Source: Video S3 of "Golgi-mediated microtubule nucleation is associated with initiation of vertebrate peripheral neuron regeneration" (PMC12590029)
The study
The authors culture dissociated dorsal root ganglion (DRG) sensory neurons from adult rats, where dissection and dissociation serve as the axon injury, and study the Golgi and microtubules as the neurons regrow axons. They also use sciatic nerve injury in rats and fixed human DRG neurons.

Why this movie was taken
It is a drug test on a living rat DRG neuron at 36 h post-injury, before and after adding brefeldin A (BFA, 5 µg/mL in the methods), which inhibits protein transport from the endoplasmic reticulum to the Golgi. EB3-mScarlet-I, shown in greyscale, labels microtubule plus-ends; moving EB3 comets report growing microtubule ends. Galt7-NeonGreen, shown in red, labels the Golgi. Three panels side by side are labelled 0, 10 and 30 minutes (left to right), taken as time relative to BFA addition; each plays a short sequence. The related figure describes 1-min sequences; the methods say EB3 images were taken as fast as possible for 1 to 3 min. Widefield, 63x objective, deconvolved. The exact frame interval is not given, and no scale bar is visible.

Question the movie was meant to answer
Does BFA affect the Golgi label and the EB3 comets in the neuron, and if so how and when?

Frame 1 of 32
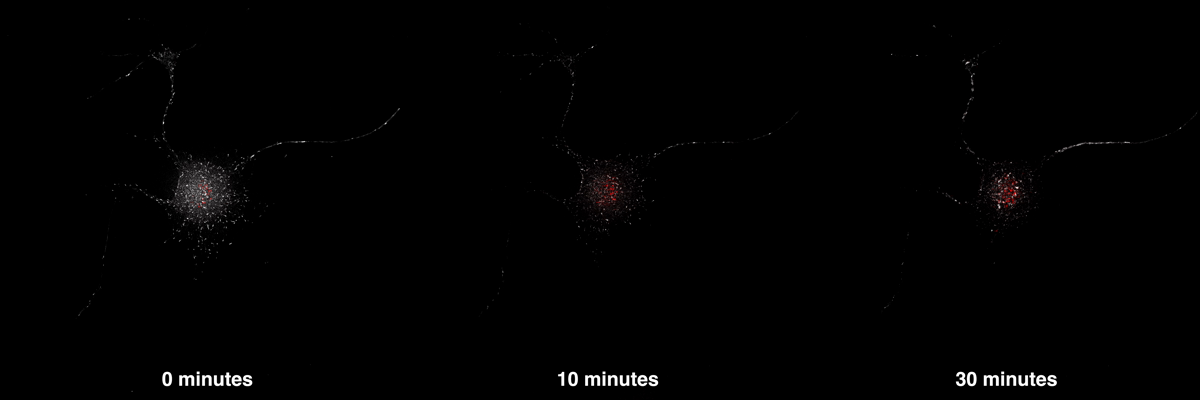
This injured adult sensory neuron is rebuilding axons, which needs membrane and proteins processed by the Golgi, and growing microtubules to extend and supply the new processes. EB3 binds the freshly polymerised cap of a microtubule, so each punctum probably marks a growing plus-end. In other cell types the Golgi also nucleates microtubules; whether it does so here is part of what the drug can probe. BFA is known to block the Arf1 activation needed for COPI coats, so Golgi enzymes such as Galt7 typically redistribute into the ER within minutes.

Before the drug takes effect (0 min), the soma is packed with EB3 puncta, which continue into its thin periphery and line up along several neurites, consistent with widespread microtubule growth. Galt7 sits in a few small patches near the middle of the soma, a restricted Golgi. At 10 min somatic EB3 has fallen to about a quarter, and the neurites have dimmed too, though less, so the early loss is not confined to the soma. At 30 min the soma is no dimmer than at 10 min, but the margin is sparser still, the upper neurite is almost back to its starting level and one axon stretch is about twice as bright as before the drug. The thin side branch and distal axon stay low. Galt7 at 10 and 30 min fills the central soma with haze and then coarser clumps. Its visible signal roughly triples, which redistribution alone cannot do, so focus or display scaling also contributes.

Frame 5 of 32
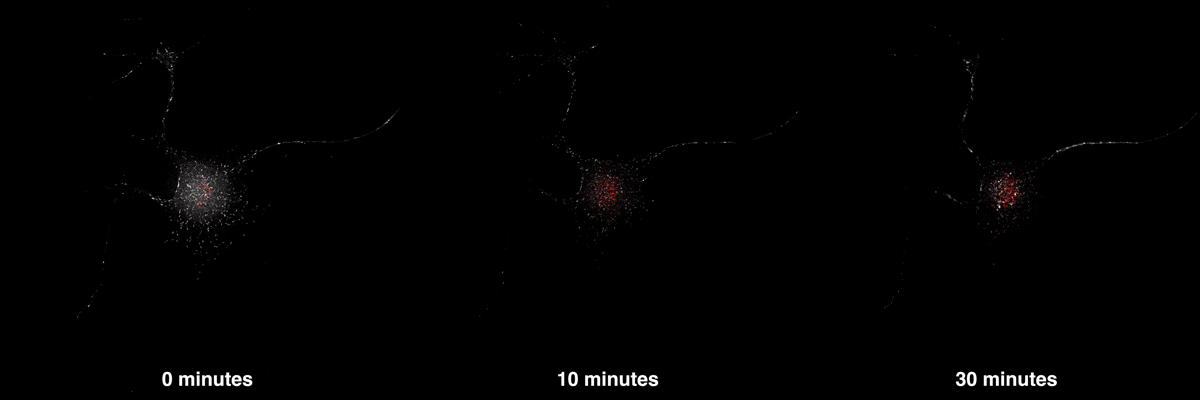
Microtubule ends are still growing in all three conditions, so by 30 min BFA has thinned the somatic EB3 population without stopping growth altogether. Before the drug acts, EB3 puncta in the thin margin of the soma and along the neurites shift from moment to moment while the neuron's outline holds still. This fits caps that form, advance and dissolve as tubulin adds and hydrolyses GTP. The soma is too crowded to follow single caps, but in the sparser margin and the long axon some puncta can be matched between images, and most of these step away from the cell body. The sparser puncta at 10 min also move, as do some in the processes at 30 min.

The bright axon stretch at 30 min stays in place as a whole, but brighter spots inside it edge outward. It probably combines growing ends with EB3 bound along microtubule shafts, so its brightness alone does not show more growth.

The Galt7 pattern in each condition is essentially unchanged, so Golgi remodelling is slower than plus-end turnover and shows up between time points.

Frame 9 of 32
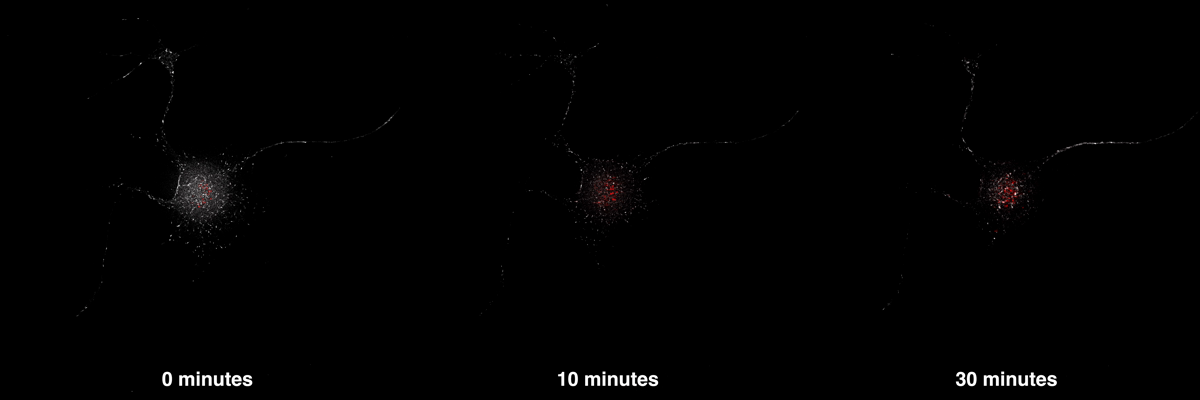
The neuron keeps turning over its microtubule ends, but visible EB3 is slowly falling in every condition. Before the drug acts, individual puncta in the thin somatic margin and upper neurites move or disappear, and the margin has lost about a fifth of its puncta since the start, although it is still well populated. New growth or rescue replaces many caps lost to pausing and catastrophe. Total EB3 has fallen by roughly 5 to 13% in all three sequences while Galt7 has not followed the same steady fall, which points to bleaching of the EB3 label. A line of EB3 along one edge of the soma, beside a neurite base, persists, suggesting several microtubule ends sharing a bundled path there.

At 10 and 30 min the remaining puncta also move, but the somatic margin does not refill, so its sparseness is not a momentary lull. The bright axon stretch at 30 min persists. One explanation is that BFA reduces Golgi-linked nucleation in the soma while axonal microtubules regrow from local ends; in hippocampal neurons, axonal microtubules can be nucleated with the help of augmin rather than a centrosome (PMC4947180).

Galt7 again holds its pattern within each condition. Its redistribution and the EB3 loss are both already present at 10 min, so their order is unresolved.

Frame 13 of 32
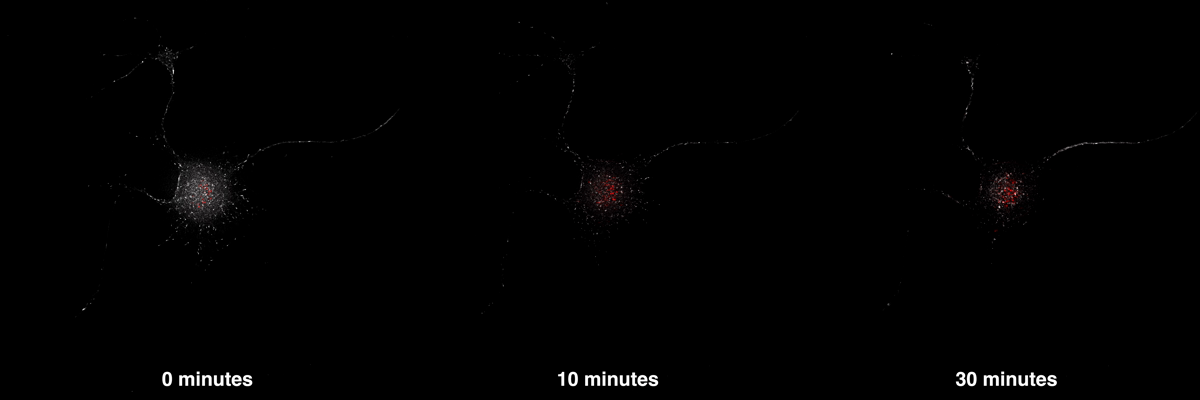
Before the drug acts, microtubules in the thin somatic margin grow outward from the cell body, plus-ends leading. EB3 puncta now form short rows or streaks pointing away from the soma, most clearly on the side without major neurites, and those that can be followed mostly step outward, about three for each one moving inward. A radial array like this would carry growing ends from the soma toward the edge, but it does not show where they were nucleated. The edge bundle and the small Galt7 patches stay in place.

At 10 and 30 min the sparse puncta keep moving, in visibly shorter steps than before the drug, without repopulating the margin. At 30 min EB3 fades near the soma in the upper neurite but stays strong farther along it and in the bright axon stretch. That stretch is brighter than before BFA, so uniform bleaching alone cannot explain the somatic loss; a shift of free EB3 to axonal microtubules is possible, though focus and scaling could also contribute.

The main Galt7 clumps at 30 min persist, but a small outlying spot dims slightly. It may be a moving Golgi fragment or a focus change.

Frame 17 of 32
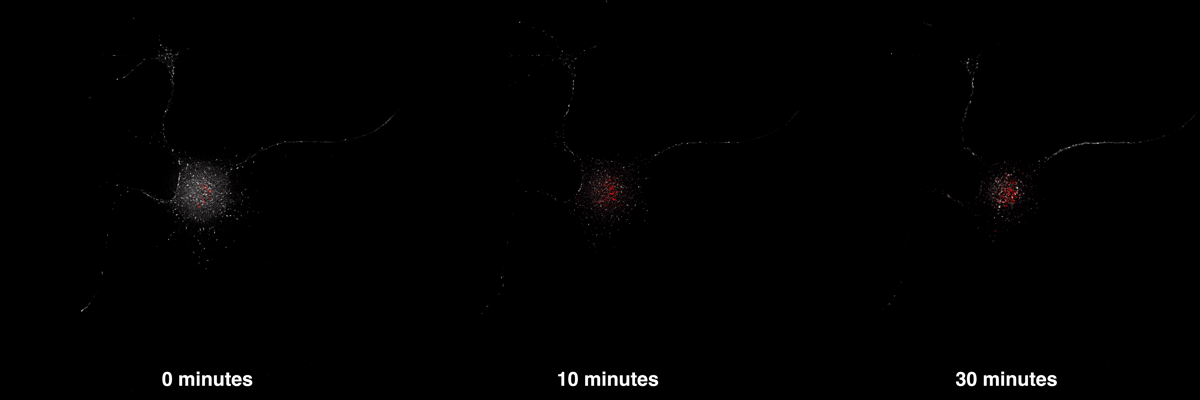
Before the drug acts, microtubule ends in the thin somatic margin still grow mostly outward, but their visible number keeps falling: about half the puncta seen at the start are left, and the radial streaks are less distinct. Total EB3 has dropped by similar fractions in all three conditions (about 16 to 22%), while Galt7 has stayed nearly level. Bleaching of the EB3 label is therefore the simplest explanation, although real catastrophe or a small focus change at the thin edge could add to it. Since this precedes the drug effect, part of the later decline may not be due to BFA.

At 10 min, an EB3 line runs along the same somatic edge that held the bundle before treatment. Some microtubules there probably survive and still support growth, even though the margin around them stays sparse. At 30 min the bright axon stretch persists, and puncta along the upper neurite still change.

The main Galt7 clumps remain at 30 min, while tiny spots just outside them come and go. These could be mobile Golgi-derived fragments, but focus flicker is equally possible.

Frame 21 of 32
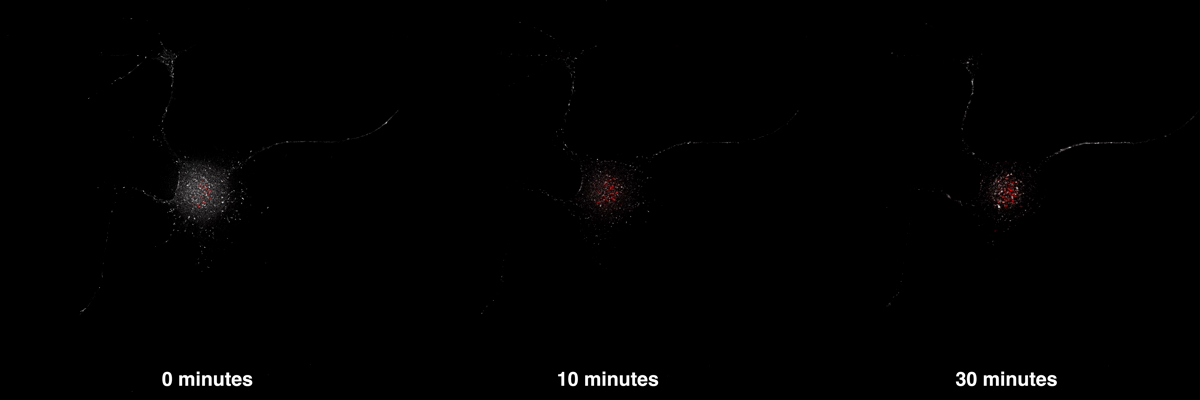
Microtubules in a side branch of the upper neurite are growing in both directions. Before the drug acts, one EB3 punctum in the outer part of the branch moves steadily toward the cell body, while fainter ones nearby step outward. The branch does not end there, because a spot farther along the same track stays almost still. In cultured adult rat DRG neurons 98% of EB3 comets grow away from the soma (PMC12876149), so an inward one is unusual for an axon; this branch may hold mixed-polarity microtubules, or two processes may overlap. EB3 also brightens in the distal part of the long axon, so growth or EB3 binding there changes far from the soma.

The lower somatic margin stays sparse, with brighter puncta still on one flank, and the puncta that can be followed there continue outward.

At 10 min, the EB3 line along the somatic edge persists. At 30 min, EB3 still flickers in the short side neurite, and the axon stretch and main Galt7 clumps remain, with no further Golgi change within this interval.

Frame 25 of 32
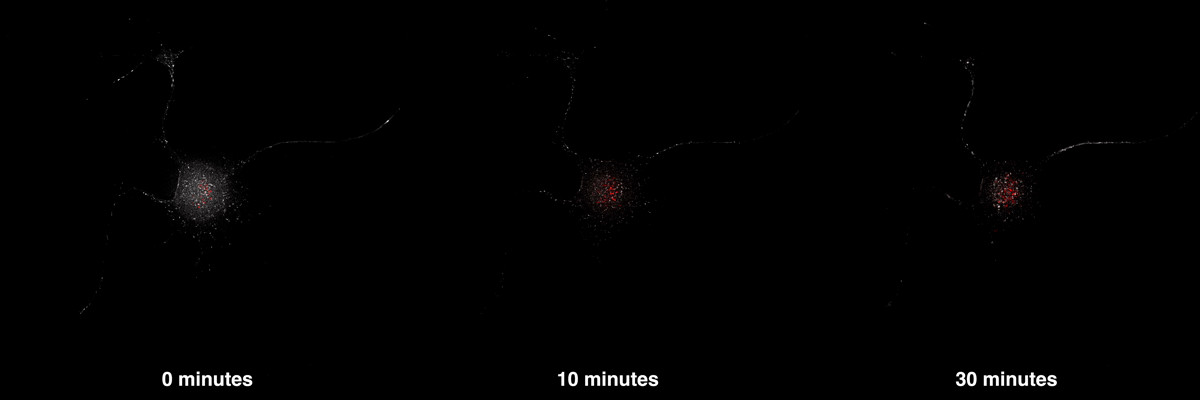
In the side branch before the drug, oppositely growing microtubule ends have just passed each other. The brightest EB3 punctum now advances outward and intensifies, while the one that appears behind it lies on the path of the earlier inward-moving end. The outward one steps about as far per image as the ends in the somatic margin, so it is not slowing. Closely spaced puncta could still be confused where the paths cross. EB3 also stays bright in the distal part of the long axon, so local growth or binding there holds up against the general fade.

Around the soma, the flank that had kept its bright puncta thins a little further, and total EB3 continues down in all three conditions. Bleaching can explain much of this decline; the brightening in the branch and distal axon shows that local turnover continues on top of it.

At 10 min, the EB3 line along the somatic edge dims but stays visible, while puncta in the adjacent side neurite become clearer. At 30 min, the axon stretch and Galt7 clumps persist, so neither changes further on this timescale.

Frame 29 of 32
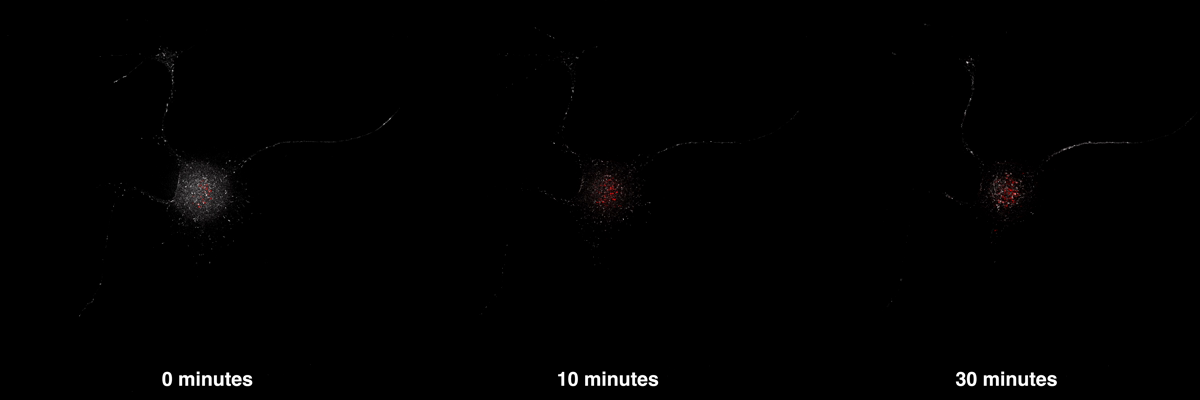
In the side branch before the drug, one microtubule keeps growing outward at an undiminished pace. The leading EB3 punctum advances by about the same step in each image, while the one behind it stays almost in place, so the gap between them widens. The rear one may be the inward-growing end now pausing, or a fresh cap on another microtubule.

The branch is dimmer overall. In the distal long axon the brightest spot fades but the total EB3 there holds, so that stretch has not followed the somatic decline. EB3 brightens midway along the upper neurite, so local turnover continues. Somatic margin puncta keep rearranging but stay faint, now less than half their starting number.

At 10 min the EB3 line along the somatic edge is still there, so those microtubules probably persisted. At 30 min the bright axon stretch and main Galt7 clumps are unchanged, leaving the drug's effect as a difference between time points.

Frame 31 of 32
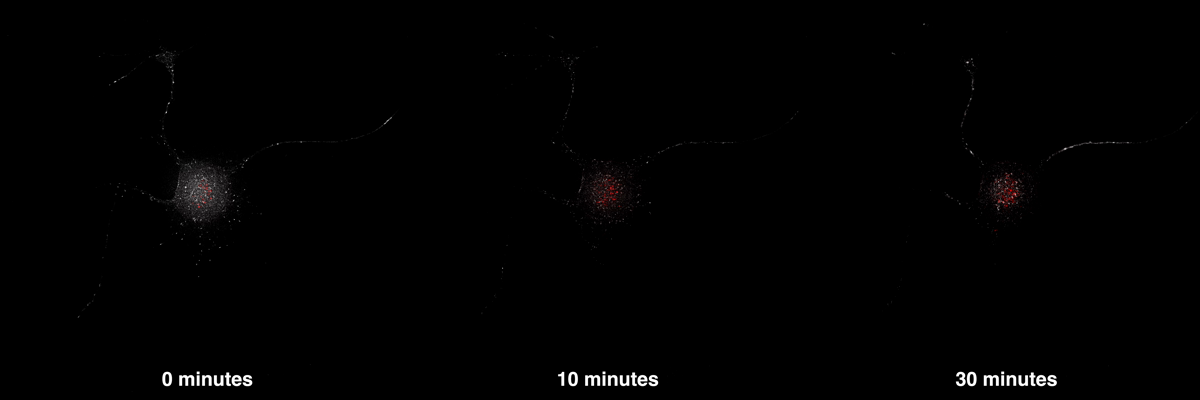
Before the drug acts, microtubule ends still occupy the thin somatic margin. EB3 puncta there look crisper in this last image, and several below the soma line up in a row pointing away from it, consistent with caps following a radial track. The margin has not refilled: its puncta remain well under half their starting number, and total EB3 has fallen by about a quarter since the first image. A sharper focus or a brief fluctuation could produce this single step, so bleaching remains a good explanation for most of the fade.

In the side branch, the leading EB3 punctum moves slightly farther out, with a dim spot appearing ahead of it and a streak trailing behind. The dim spot may be another growing end.

At 10 and 30 min the margin stays sparse, while the bright axon stretch and denser Galt7 clumps persist. Total EB3 has fallen by about a third within each of these sequences as well. Altered Golgi organisation thus accompanies reduced somatic EB3, but sparing is selective: at 30 min the upper neurite and one axon stretch stay bright, whereas the side branch and distal axon do not. Golgi-dependent nucleation remains a plausible link, but without an untreated time control this neuron cannot prove it.

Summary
At 36 h after injury, this sensory neuron is regrowing processes on dynamic microtubules. EB3 binds growing plus-ends, and Galt7 marks the Golgi, whose enzymes BFA is known to return to the ER. At 0 min, EB3 puncta fill the soma, its thin margin and the neurites, while Galt7 sits in small central patches. Most marginal puncta that can be followed move outward, so this array is largely plus-end-out. One side branch also carries an inward-growing end (frames 11 to 21). At 10 min, somatic EB3 is down to about a quarter, neurites are dimmer, and Galt7 is hazier. At 30 min, Galt7 forms coarser clumps, somatic EB3 is no lower than at 10 min, the margin is sparser, and one axon stretch has bright EB3. The remaining ends still move mostly outward, but in about half-length steps. Within each sequence of 16 distinct images (each shown twice), puncta turn over but Galt7 hardly changes, so Golgi remodelling shows only between time points. Reduced Golgi-linked nucleation could explain the somatic loss, but the movie does not show nucleation. In other cells, BFA moves the Golgi nucleation scaffold AKAP450 to ER exit sites, which then nucleate microtubules (PMC4113106), so losing the compact Golgi need not abolish nucleation.

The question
The movie answers partly. After BFA, Galt7 changes from small patches to a haze by 10 min and coarse clumps by 30 min, staying in the central soma. EB3 falls in the soma and margin by 10 min and stays low at 30 min. Neurites dim too at 10 min; at 30 min the upper neurite and proximal axon recover or exceed their starting level, but the side branch and distal axon do not. Which changed first, Golgi or EB3, is unresolved. EB3 also fades by 26 to 33% within every sequence, including before the drug, while Galt7 falls by no more than about a tenth, so bleaching is likely. In another EB3 and Golgi movie from this study, with no BFA mentioned, EB3 fades even more. The drop in soma EB3 between 0 and 10 min is much larger than the fade during the 0 min sequence, so bleaching at that rate does not account for it alone, but focus and display scaling may differ between panels. One neuron without a vehicle control cannot establish causation.

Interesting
1. The surviving growing ends seem slower after BFA. In the margin, the median step per image falls by about half at 10 min and stays there at 30 min (few tracks), and axonal ends are also slower. This suggests that elongation, not only the number of ends, is affected, perhaps through cell stress, temperature or light exposure. It holds only if the image interval was equal in all panels. Confidence is moderate; time-stamped imaging with a vehicle control would test it.

2. One axon stretch holds EB3 about twice as bright at 30 min as before BFA, and kymographs show outward-moving ends within a steady background. Freed EB3 may bind axonal microtubules along their shafts, or local growth may rise. The brightening is fairly clear, its cause uncertain. Fixed exposure, a vehicle control and a tubulin label would separate these.

3. Galt7 at 30 min is clumped, not uniformly dispersed as expected for complete ER redistribution, and its visible signal is about three times that at 0 min. It may mark Golgi remnants, ER-associated aggregates or incomplete drug action; redistribution alone cannot add signal, so focus or scaling must contribute. I am moderately sure of the clumping, not its identity. Co-labelling with ER, GM130 and trans-Golgi markers, then BFA washout, would test this.

